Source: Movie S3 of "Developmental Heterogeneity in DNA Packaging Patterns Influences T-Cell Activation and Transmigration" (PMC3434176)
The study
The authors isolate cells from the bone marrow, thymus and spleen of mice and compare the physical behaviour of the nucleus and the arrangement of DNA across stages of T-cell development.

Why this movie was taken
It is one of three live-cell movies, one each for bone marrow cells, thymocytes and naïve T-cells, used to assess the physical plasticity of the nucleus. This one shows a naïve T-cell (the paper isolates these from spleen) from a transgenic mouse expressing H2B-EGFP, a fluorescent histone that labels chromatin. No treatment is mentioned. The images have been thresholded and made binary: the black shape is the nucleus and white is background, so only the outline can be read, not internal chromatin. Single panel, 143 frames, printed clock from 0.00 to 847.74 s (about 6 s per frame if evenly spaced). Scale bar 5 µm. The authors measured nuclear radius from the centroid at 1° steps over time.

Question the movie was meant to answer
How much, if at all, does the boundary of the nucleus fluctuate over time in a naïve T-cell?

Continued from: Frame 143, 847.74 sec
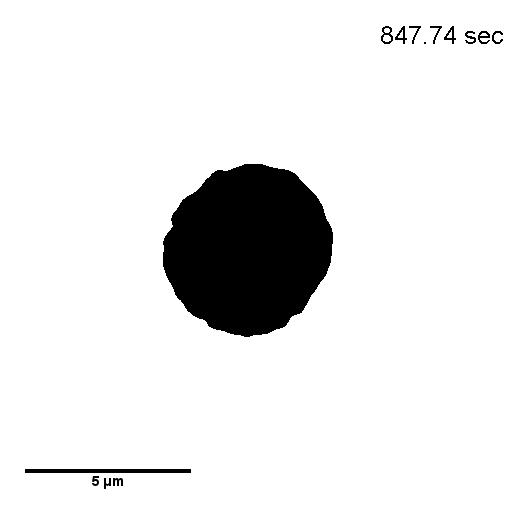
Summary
A resting naïve T-cell's nucleus balances internal resistance from chromatin and the envelope against outside forces from the cytoskeleton. In isolated mammalian nuclei, chromatin governs the response to small strains and lamin A/C only that to large ones [PMC5973264], so at the tiny strains seen here chromatin probably matters most. H2B-EGFP marks the chromatin edge, so the outline stands in for the envelope.

From 0 to 848 seconds this nucleus stayed near-round, between about 5.1 and 5.45 µm across, starting at 5.15 by 5.3 and ending at 5.1 by 5.2 µm. Size peaks at 287, 591, 716, 770 and 788 seconds all reversed, some within six seconds, so focus or threshold shifts explain them better than volume change. Local dents and corners came and went without becoming a lobe, around a fine contour that otherwise kept the same pattern and orientation. One flank dent held its site throughout, flickering only in depth. One gentle flattening, up to 0.05 µm deep, built from about 130 seconds and recovered by 250. The nucleus shifted about 0.2 µm and showed no lasting deformation, being stiff, elastic or lightly loaded.

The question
This naïve T-cell's nuclear boundary fluctuates very little. The radius at a given angle varies with a standard deviation of about 0.03 µm, 1% of 2.6 µm, and at most 0.14 µm; mean diameter stays within about 2% of its average. The frames at 0, 346, 633 and 848 seconds show nearly the same round shape; those at 770 and 776 show the largest quick size change.

Measured the same way, the paper's companion movies of one bone marrow cell and one thymocyte vary by about 8% (0.23 and 0.25 µm), with lobes and indentations that persist over many frames; turning of those nuclei may contribute. The naïve nucleus's fine edge changes carry almost no memory from frame to frame, so much of even its 1% may be threshold and focus noise, and the figure is best taken as an upper limit. The contrast is large, but with one cell per stage it cannot establish a developmental difference, nor can outlines show why this edge is stable.

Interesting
1. The nucleus carries a fixed surface relief, including a flank dent about 0.05 µm deep on average that stays inward in every frame at the same angle. The whole contour turns by no more than about one or two degrees in 14 minutes, so there is little net in-plane rotation. The dent could be a centrosome-facing indentation or a chromatin-poor patch. Confident that the site is real, unsure of its cause. Image H2B-EGFP in grey levels with envelope and centrosome markers.

2. The nucleus flattens slightly, about 2 µm around from that dent, between about 130 and 240 seconds, then recovers. It is the clearest boundary change that outlasts single frames, and could be elastic recoil from a small cytoskeletal push, though tilt or chromatin rearrangement could mimic it. Moderately confident that it is not frame-to-frame noise, low confidence in the cause. Image in three dimensions with an actin marker.

3. The chromatin edge roughens gradually, by some 40% from the first minutes to the last, while flicker in overall size also grows. This could mean chromatin change or light stress, but bleaching at a fixed threshold could mimic it and would raise both together. Low confidence in a biological cause. Measure roughness against intensity, vary light dose, and compare fixed cells.

4. The nucleus drifts about 0.2 µm without changing shape. The cell may be creeping or the nucleus shifting inside it, but stage drift is equally plausible. Low confidence. Track the plasma membrane and fixed beads, then inhibit actin or microtubules; boundary motion under these drugs would also help separate stiffness from low load.

